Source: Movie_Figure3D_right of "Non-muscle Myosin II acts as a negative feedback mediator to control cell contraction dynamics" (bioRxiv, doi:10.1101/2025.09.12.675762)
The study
The authors ask how the Rho signal network that controls cell contraction is regulated in adherent mammalian cells. They combine simulations with live imaging of U2OS cells in which Myosin II activation is changed, for example through the Myosin-activating kinase ROCK1.

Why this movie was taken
It is one of a set comparing cells with and without constitutively active ROCK1 (CA-ROCK1), a truncated ROCK1 that activates Myosin independently of Rho. U2OS cells on collagen-coated glass co-express both constructs and are filmed by TIRF, which shows signal at or near the attached cell surface. Left panel: mCherry-CA-ROCK1. Right panel: mCitrine-GEF-H1 C53R, a Rho activator that cannot bind microtubules; it stimulates the network, and its recruitment to the plasma membrane follows local Rho activity. Both panels are greyscale. One frame every 8 s (7.5 per min), from 00:00 to 23:04 min:sec on the printed clock. Scale bar 10 µm. Imaging started 42 h after plating.

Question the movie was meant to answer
In a cell expressing CA-ROCK1, how is the GEF-H1 C53R signal distributed across the attached cell area, and does it change over time?

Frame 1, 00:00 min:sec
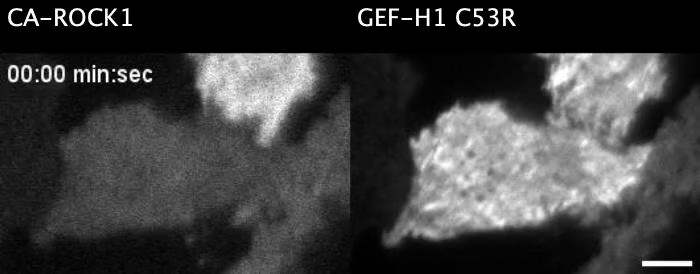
These U2OS cells control contraction through a Rho network at the membrane facing the collagen. GEF-H1 activates Rho, and active Rho is known from earlier work to bring more GEF-H1 to the membrane, a positive feedback. Rho also switches on ROCK, which activates Myosin II, and in that work active Myosin II binds and inhibits the GEF, so activity can rise and fall as pulses or waves [PMC7710677]. GEF-H1 C53R escapes microtubule sequestration and so drives the network, while its local enrichment reports Rho activity. CA-ROCK1 activates Myosin without waiting for Rho, so the experiment asks what patterns remain once that link is bypassed.

The cells carry different doses. The central cell has strong GEF-H1 C53R but weak, diffuse CA-ROCK1; the upper neighbour has far more CA-ROCK1 and a streaky GEF-H1 signal; the cell at the right has little GEF-H1. A small lobe slightly richer in CA-ROCK1 sits at the central cell's lower right edge. In the central cell, GEF-H1 already lies in micrometre-scale patches across the attached area, richest along the lower margin and near the right end, with a dimmer zone between. The patches probably mark local Rho activity, although closer membrane contact would also brighten TIRF signal, and the nearly even CA-ROCK1 signal argues against contact alone. One frame cannot show whether they are pulsing or fixed.

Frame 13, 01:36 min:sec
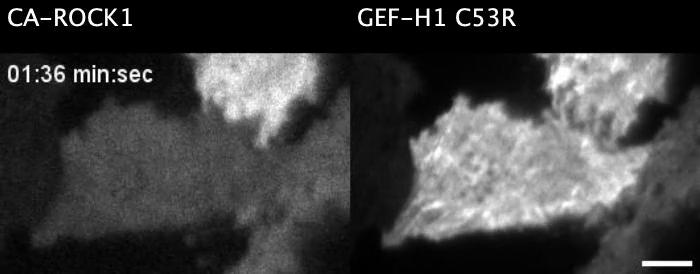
The central cell's GEF-H1 is rearranging locally rather than firing as one pulse. GEF-H1 C53R patches fade, appear and merge over tens of seconds, yet the broad layout holds, with enrichment along the lower margin and at the right end. The largest steady gain is near the right part of the lower margin: GEF-H1 there rises by about a quarter while the cell edge below it spreads outward by about 1 µm. Other structures hold: a curved cluster in the left-central area takes shape by 00:16 and is still recognisable at 01:36, and a GEF-poor spot framed by a looped band near the lower-left tail stays put. No band of GEF-H1 travels across the cell.

This could be local Rho feedback that turns over its fine pattern without synchronising into a pulse, possibly because Myosin activity is no longer set by Rho alone. CA-ROCK1 varies far less than GEF-H1, so uneven membrane contact probably explains only part of the patches. Toward the lower-left tail, GEF-H1 follows the cell's margin in streaks, perhaps along contractile bundles or membrane folds. The upper edge pushes out a protrusion about 2 µm long, so the cell border remains active. Ninety-six seconds is too short to exclude slower pulses.

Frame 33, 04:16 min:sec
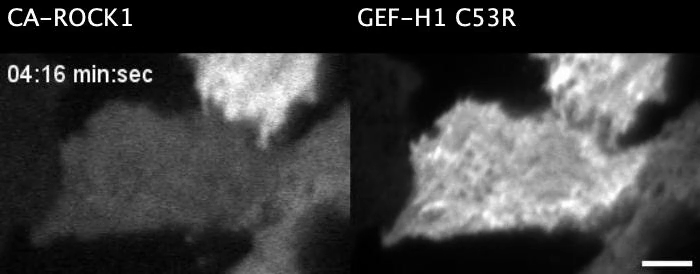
The central cell goes on enriching GEF-H1 at the same places, with no pulse or travelling wave over these 160 seconds. The row of patches on the right part of the lower margin strengthens until about 03:12 and then plateaus as the brightest site, while the margin beneath it spreads outward by a further micrometre. Enrichment follows this spreading edge, either through local Rho activity or through closer contact of newly attached membrane. GEF-H1 C53R also stays high at the right end, and a patch beside the upper neighbour persists and elongates. Patches still reshape and merge, but more slowly than in the first minute.

The duller zone remains a rounded area framed by the enriched margins. Its GEF-H1 signal is about 15% below that of the right end, while CA-ROCK1 is equally strong in both. Looser membrane contact should dim both proteins, so weaker GEF recruitment is the more likely reason, perhaps in the region under the nucleus.

The small upper protrusion has withdrawn, leaving a rounder edge, while the overall footprint hardly changes. The cell is therefore not visibly contracting as a whole. A steady pattern fits Myosin activation partly uncoupled from Rho, but this cell alone cannot prove CA-ROCK1 is the cause.

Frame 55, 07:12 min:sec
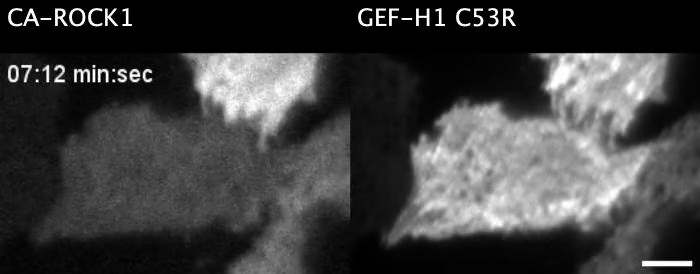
The central cell's GEF-H1 has settled into a nearly standing pattern: the same sites keep GEF-H1 C53R for almost three minutes, with no pulse or travelling wave. The bright cluster on the lower margin, the row of patches toward its right and the patch beside the upper neighbour all persist, while neighbouring puncta in that row change shape and partly merge. Turnover is clearly slower than in the first 96 seconds, and many fine features now last minutes.

The GEF-poor places last too. Micrometre-sized holes in the left-central area and a small dark spot in the duller zone keep their positions. CA-ROCK1 shows shallower dips in the left-central area as well. A drop in Rho activity alone would spare CA-ROCK1, so these holes are probably structural, such as lifted membrane or an adhesion or organelle that excludes both proteins, rather than passing dips in Rho activity.

GEF-H1 C53R fades by about 6% near the left margin, while the lower margin gains only slightly, so this looks like slow local drift. The cell keeps its footprint, with no visible whole-cell contraction. The upper neighbour's CA-ROCK1-rich finger thins toward its tip, though the tip itself stays in place.

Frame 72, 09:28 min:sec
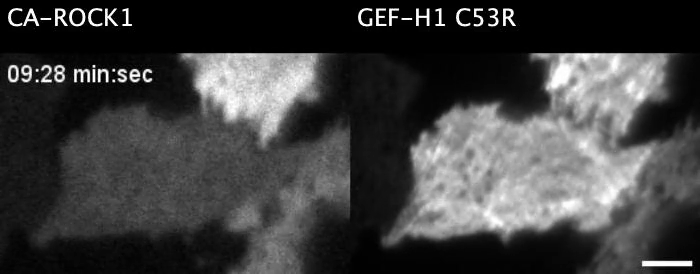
The central cell's GEF-H1 still holds its standing pattern, and most of the change is now at the cell edges. GEF-H1 C53R stays in the cluster on the lower margin, the row to its right and the patch beside the upper neighbour, again with no pulse or wave. An elongated GEF-poor patch is clearer just above the row by 08:16 and persists, so the interior is still being remodelled, whether through weaker Rho feedback or locally lifted membrane.

From 07:36 the lower margin near the cluster sends out a small spike that widens into a pointed protrusion, while the edge to its right recedes into a notch. Beyond this notch a lobe with more CA-ROCK1 than the central cell body re-forms and grows to about 24 µm², where a fainter lobe had faded away by about 05:00. It may be the right-hand neighbour spreading into or under the central cell's border, where their signals would add. The same neighbour meanwhile draws its upper border back by 2 to 3 µm, so its edges are not moving together. The GEF sites next to these edge movements hardly shift, so the standing pattern does not depend on a still margin.

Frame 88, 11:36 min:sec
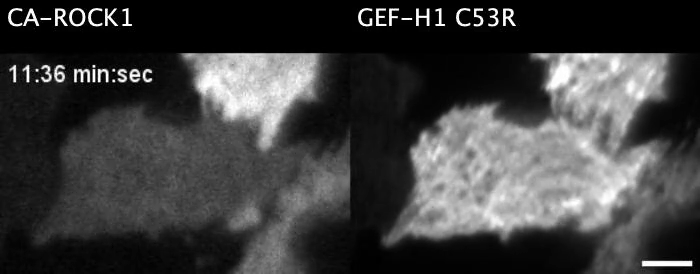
The right-hand neighbour is now pulling back quickly, and the central cell withdraws part of its own upper edge, while its GEF-H1 keeps the standing pattern. The right-hand neighbour's upper border retreats by 3 to 5 µm in about two minutes, its lower edge recedes too, and by 11:36 its upper border is drawn into streaks that may be retraction fibres still held by adhesions. The central cell's upper margin retreats by about 2 µm near the upper neighbour, deepening a concavity, without any surge of GEF-H1 C53R beforehand. This retraction was therefore not driven by a visible Rho pulse; CA-ROCK1-driven Myosin or a released adhesion could both cause it. The upper neighbour behaves differently: its CA-ROCK1-rich finger thickens toward the tip, which edges forward by about 1 µm.

In the central cell there is still no pulse or wave, though site strengths drift. The row near the lower margin dims by about 5%, while right-end patches stay bright. Left-central holes persist, and curved bands become clearer within the duller zone, perhaps following actin arcs or membrane folds. The CA-ROCK1-richer lobe shrinks slightly, so the neighbour is not visibly spreading further there.

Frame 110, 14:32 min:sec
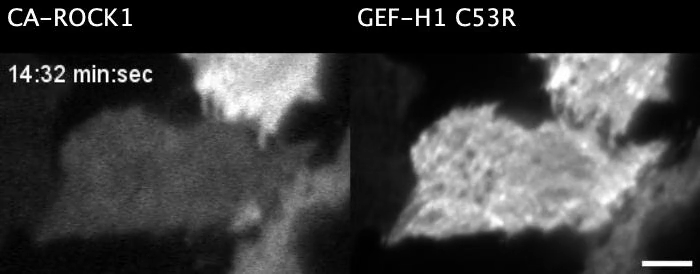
The central cell's GEF-H1 still holds its standing pattern, and single sites in it strengthen or weaken without passing activity on. The row near the lower margin loses about a tenth of its GEF-H1 C53R from about 12:00 on and has not recovered by 14:32; the duller zone also darkens by several per cent. The patches at the right end and the spot beside the upper neighbour stay enriched. The looped band around the GEF-poor spot near the lower-left tail, there since the first frames, brightens on its upper side, perhaps along actin bundles or membrane folds. Nearly fifteen minutes without a pulse or wave makes slow, cell-wide oscillation less likely.

In the duller zone, the curved bands lose contrast, so they were less lasting than the left-central holes, which keep both position and depth.

The upper neighbour's CA-ROCK1-rich finger now thins to a strand again and its tip recedes by about 1 µm, while the right-hand neighbour's upper border draws back further, opening a gap beside the central cell. Tension on a partly anchored tip could do this. The central cell's lower notch becomes shallower and the spike on its lower margin shortens, yet its footprint barely changes.

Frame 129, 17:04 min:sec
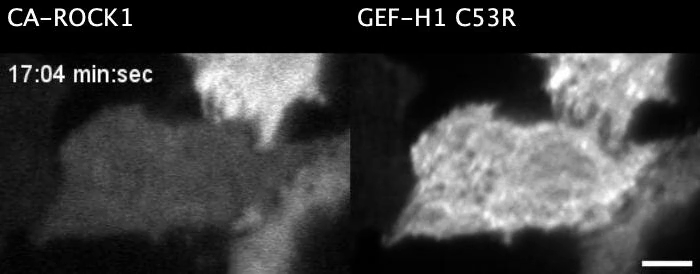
The neighbouring cells have switched from withdrawing to re-spreading, while the central cell's GEF-H1 keeps its broad pattern without a pulse or wave. The upper neighbour's CA-ROCK1-rich finger is thinnest around 15:00 to 15:44, then thickens again and its tip edges forward, reoccupying the place it had left. From about 15:20 the right-hand neighbour advances its upper border by 2 to 3 µm and fills the gap beside the central cell's right tip, which becomes blunter. High CA-ROCK1 therefore does not lock these cells into steady retraction; local protrusion can still win.

The central cell advances its upper edge by about a micrometre, flattening the concavity there, and the spike on its lower margin, which had shortened, grows out again from 14:56. Its duller zone stands out as an oval framed by GEF-H1 C53R, a shape that would fit the nucleus above. The left-central holes keep their depth, and the right-end patches change by no more than a few per cent, so the interior is steadier than the edges. The CA-ROCK1-richer lobe fades and shrinks, as if the overlapping neighbour were thinning or lifting there.

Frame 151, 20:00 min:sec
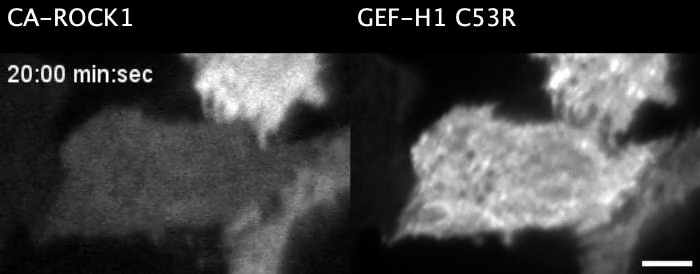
The central cell still shows no pulse or wave of GEF-H1, and its standing pattern keeps its contrast while shifting slightly in place. GEF-H1 C53R frames the duller oval clearly until about 18:32. After that the oval's lower part gains a few per cent of signal, and by 20:00 a faint curved band crosses it, while its upper part stays dull. The nucleus may still set the oval's position, but GEF recruitment there clearly varies over minutes. Left-central holes stay as deep as before, and the looped band near the lower-left tail stays recognisable, although a little weaker.

The upper neighbour's re-spreading does not last: its CA-ROCK1-rich finger narrows again to a thin strand while its tip barely moves, which favours anchorage under tension. Meanwhile the right-hand neighbour advances its upper border by about a micrometre, narrowing the gap between the two. The CA-ROCK1-richer lobe is dimmest around 17:30 to 18:00, then returns elongated, so its earlier fading was not lasting loss. Neighbours with high CA-ROCK1 thus still remodel their edges locally, out of step with each other.

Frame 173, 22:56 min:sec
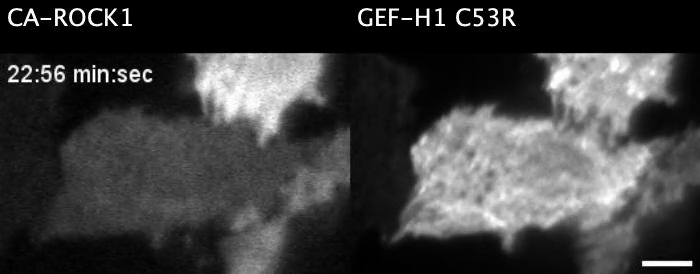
The central cell reaches the end of the recording with GEF-H1 still patterned across the attached area and no pulse or travelling wave in almost 23 minutes. GEF-H1 C53R gathers into a broader patch along the lower right end, while the spot beside the upper neighbour persists. The upper margin spreads outward by nearly a micrometre and GEF-H1 brightens in a strip just inside it. Next to this strip, the upper part of the duller oval darkens by about 7%, so with its lower part filled in it is now a narrower GEF-poor zone toward the upper neighbour. A fixed nuclear footprint alone therefore does not explain the oval.

The looped band near the tail opens into arcs and streaks, probably because actin bundles or folds realign. Left-central holes remain, and the lower spike lengthens slightly. The upper neighbour's CA-ROCK1-rich finger widens again at its base with its tip nearly fixed, further favouring anchorage.

A steady, slowly drifting pattern fits Myosin activation that bypasses Rho, making inhibition of the GEF constant rather than timed. A steady TIRF signal does not itself show that Rho activity is high, and the cause needs comparison with cells lacking CA-ROCK1.

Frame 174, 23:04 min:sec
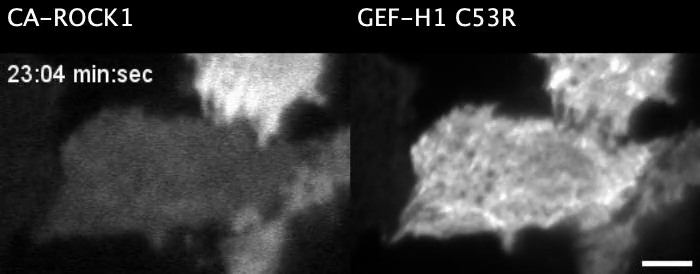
The central cell's GEF-H1 pattern did not visibly change over these last 8 seconds. GEF-H1 C53R stays in the streak on the lower margin, the broad patch along the lower right end and the spot beside the upper neighbour, while the left-central holes and the narrowed GEF-poor zone hold their places. Slight differences among fine puncta are no larger than frame-to-frame flicker. The slow remodelling described before therefore takes longer than a single frame interval, and the recording ends without a pulse or wave.

CA-ROCK1 remains weak and nearly even in this cell, so any effect it has probably comes from Myosin activation throughout the cell rather than from local enrichment. My reading that bypassing Rho removes timed inhibition remains a guess: strong GEF-H1 C53R expression could also suppress pulses, since in U2OS cells without CA-ROCK1 pulses are largest at intermediate GEF-H1 levels and small at the highest [PMC7710677]. Control cells therefore need matching GEF levels.

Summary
Active Rho brings GEF-H1 to the membrane, where it activates more Rho. In earlier work, Rho also drives ROCK and Myosin II, and active Myosin inhibits the GEF, allowing pulses or waves [PMC7710677]. CA-ROCK1 activates Myosin without Rho. Here, the central cell, with strong GEF-H1 C53R and weak, nearly even CA-ROCK1, kept GEF-rich patches across its attached area. In the first minute fine patches reshaped and merged; a row near the lower margin then strengthened until about 03:12 as the edge below it spread, and most sites lasted minutes. Enrichment near the lower margin and right end framed a duller oval. The row lost about a tenth of its signal between 12:00 and 14:32, and the oval's lower part filled in slightly after 18:32. A looped band near the tail, present from the start, opened into arcs and streaks by 22:56. The footprint changed by only about 3%, although the upper edge withdrew around 10:00 to 11:36 and later returned. Neighbours with more CA-ROCK1 withdrew and re-spread, out of step with each other. The steady pattern fits constant rather than timed inhibition, but that is inference.

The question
In the central cell, GEF-H1 C53R spreads across the attached area as uneven, micrometre-scale patches, generally enriched along the lower margin and at the right end. It changes by local reshaping and slow drift over minutes, with no pulse or travelling wave in 23 minutes; in 3 µm regions the signal typically varies by only about 12% between its lowest and highest values. Compare 00:00, 07:12, 11:36, 20:00 and 23:04. In the study's control movie without CA-ROCK1, filmed at the same frame rate, bands of GEF-H1 C53R about twice the resting signal cross the cell every 3 to 5 minutes. A second CA-ROCK1 cell in the set is also mostly steady but flashes about nine times in one corner, so CA-ROCK1 does not always abolish pulses. One cell per movie, with unmatched GEF levels, cannot show that CA-ROCK1 causes the difference, because very high GEF-H1 also suppresses pulses [PMC7710677].

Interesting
1. GEF-poor holes persist in the left-central area, most of them from the first two minutes to 23:04, with nearly constant depth. CA-ROCK1, averaged over many frames, shows shallower dips in the same area, whereas it shows no dip in the duller oval. The holes are therefore probably structural, lifted membrane or adhesions that exclude both proteins, and the oval is probably weaker GEF recruitment. Confidence is moderate. Imaging paxillin and a membrane marker alongside GEF-H1 would test this.

2. The CA-ROCK1-rich upper neighbour repeatedly thins and thickens a finger whose tip moves within about 2 µm. An adhesion may hold the tip while the flanks contract and re-spread. Confidence in anchorage is moderate. Paxillin imaging and laser cutting of the finger would test adhesion and tension.

3. A CA-ROCK1-richer lobe by the central cell's lower right edge is faint at 00:00, gone by about 05:00, back at about 24 µm² by 09:28, halved around 17:30 and enlarged again by 20:30. It may be the neighbour probing under or over the central cell. Confidence is low; differently labelled membranes in mixed cells would show whose it is.

